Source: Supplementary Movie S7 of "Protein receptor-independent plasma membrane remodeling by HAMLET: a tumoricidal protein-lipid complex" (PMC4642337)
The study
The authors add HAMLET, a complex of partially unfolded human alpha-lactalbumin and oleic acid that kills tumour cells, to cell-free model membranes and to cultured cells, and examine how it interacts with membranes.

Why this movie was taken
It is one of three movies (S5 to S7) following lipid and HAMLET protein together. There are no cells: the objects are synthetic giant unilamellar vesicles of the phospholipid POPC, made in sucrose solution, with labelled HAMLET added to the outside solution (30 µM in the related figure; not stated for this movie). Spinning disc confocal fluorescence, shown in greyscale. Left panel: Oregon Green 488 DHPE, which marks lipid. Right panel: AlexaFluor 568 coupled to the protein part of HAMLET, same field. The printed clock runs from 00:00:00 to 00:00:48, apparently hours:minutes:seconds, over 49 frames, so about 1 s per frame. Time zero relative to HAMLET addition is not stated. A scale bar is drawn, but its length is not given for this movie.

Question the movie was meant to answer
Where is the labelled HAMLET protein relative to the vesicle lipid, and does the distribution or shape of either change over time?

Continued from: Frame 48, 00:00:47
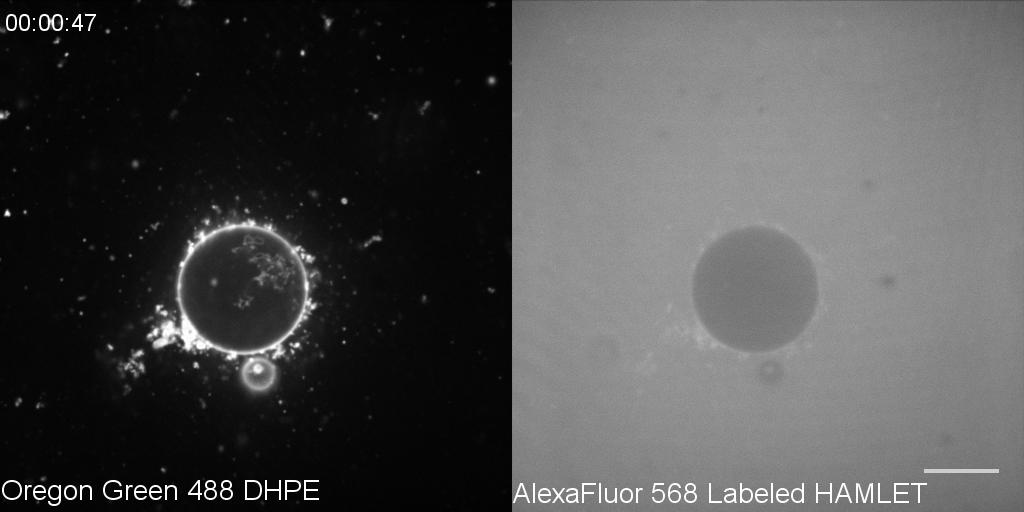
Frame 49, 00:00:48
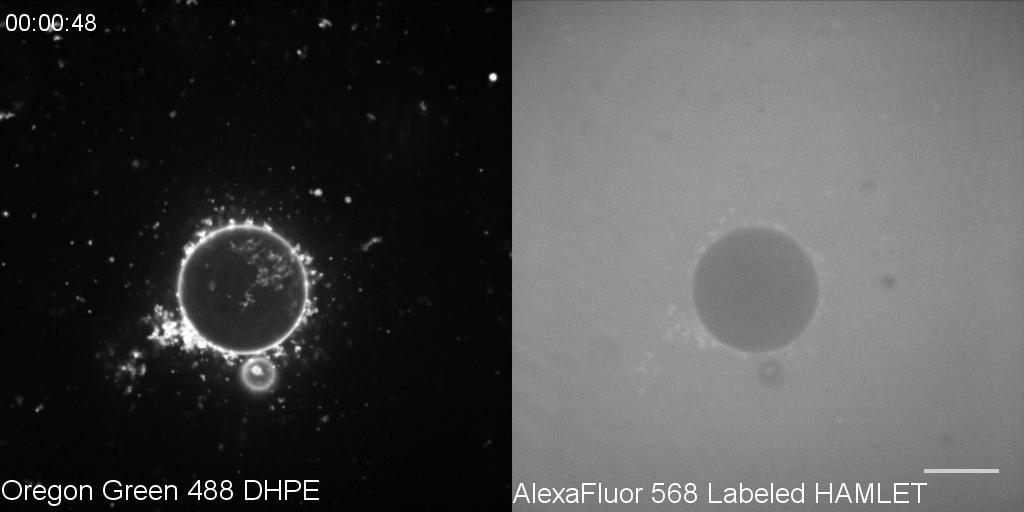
The system did not measurably change in this last second. The larger vesicle stays round and closed to HAMLET, with an evenly dark lumen, and the smaller one keeps its dark shadow. Only lipid inside the outlines moves visibly. The small tangle near the middle of the larger vesicle now appears joined to the main threads by a fine strand, as the strand at 43 s suggested, so it is probably part of one flexible network. The faint remnant of the compact body on the opposite side dims further, as expected for lipid leaving the focal plane.

Over the movie, HAMLET stays mostly in the bath and weakly marks irregular lipid outside the membrane; its faint edge around the shell mostly follows attached lipid, so binding to the smooth bilayer is not established. Enclosed threads carry a weaker trace that bleed-through could explain. Neither vesicle visibly fills, bursts or changes shape. The lumens are not fully dark, so some earlier entry cannot be separated from out-of-focus bath light. Without a view before HAMLET was added, the clusters and threads cannot be attributed to it.

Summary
Each POPC vesicle is a closed, fluid bilayer around sucrose solution, with no cytoskeleton or metabolism, so its permeability and shape depend on lipid physics and on what HAMLET does to the membrane. At 0 s both lumens are already darker than the HAMLET bath, by about 20% and 12%, and the protein weakly marks irregular lipid attached outside the larger one.

Between 3 and 7 s the focal plane moved. The vesicle outlines blurred, changed width and partly disappeared, then returned; at 7 s both lumens were as dark as at the start, so no leak occurred. From 8 to 48 s the larger vesicle kept a round shell, within about 2% of the same width, and a lumen steadily about 19% darker than the bath. The smaller vesicle could not be judged for part of this time, but its dark HAMLET shadow was clear again from about 28 s.

Membrane attached outside regrouped without lasting growth. Inside the larger outline, lipid threads writhed in place and a compact body appeared to move in depth. These movements look thermal. Neither vesicle visibly filled, burst or reshaped within 48 s.

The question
The movie answers the question partly. HAMLET is mostly in the outside solution and weakly raised on irregular external lipid (0, 17, 35 and 48 s). The faint edge around the larger shell mostly follows attached tufts and is only about 1 to 3% above the bath on smooth stretches, so binding to the plain bilayer is not established. Threads inside the larger vesicle carry a trace of signal, less than half that of external lipid of similar brightness. A compact internal body gives a brighter spot (8 to 39 s), but dye bleed-through could explain both.

Neither distribution nor vesicle shape changes progressively; the apparent changes at 3 to 7 s come from focus. A sealed neutral membrane agrees with earlier work, in which HAMLET bound egg-lecithin vesicles without causing leakage within a minute at neutral pH (PMC2826418). It is not the only outcome: in companion movie S5 a vesicle shrinks into tubular tufts over more than three minutes, and in S6 one abruptly collapses into HAMLET-marked aggregates. Without a view before HAMLET or a known addition time, this movie cannot show whether HAMLET made the clusters or threads.

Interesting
1. HAMLET marks external aggregates more than enclosed threads of similar lipid brightness. Exposed lipid may bind protein that a sealed membrane keeps from the threads. I am fairly sure of the difference, less sure of its cause, because dense clumps also collect out-of-focus light. Test: image vesicles with lipid dye alone to measure bleed-through, and use alpha-lactalbumin lacking oleic acid as control.

2. The larger vesicle contains an apparently anchored thread network, with strands linking its parts at 43 and 48 s. The threads could be inward tubules drawn from the outer bilayer, perhaps by inserted oleic acid, or leftovers from preparation. I am moderately confident of anchoring; the origin is unknown. Test: image the same vesicle in three dimensions before and after HAMLET or oleate alone, and use photobleaching to test membrane continuity.

3. A compact body inside the sealed vesicle's outline gives a HAMLET-channel spot from about 8 s. Its lipid image is saturated then, and when it dims the ratio of HAMLET to lipid signal falls to that of ordinary lipid particles, so bleed-through is probably enough. Protein that entered earlier remains possible. Test: repeat without labelled HAMLET at unsaturated exposure, then add a small soluble tracer.

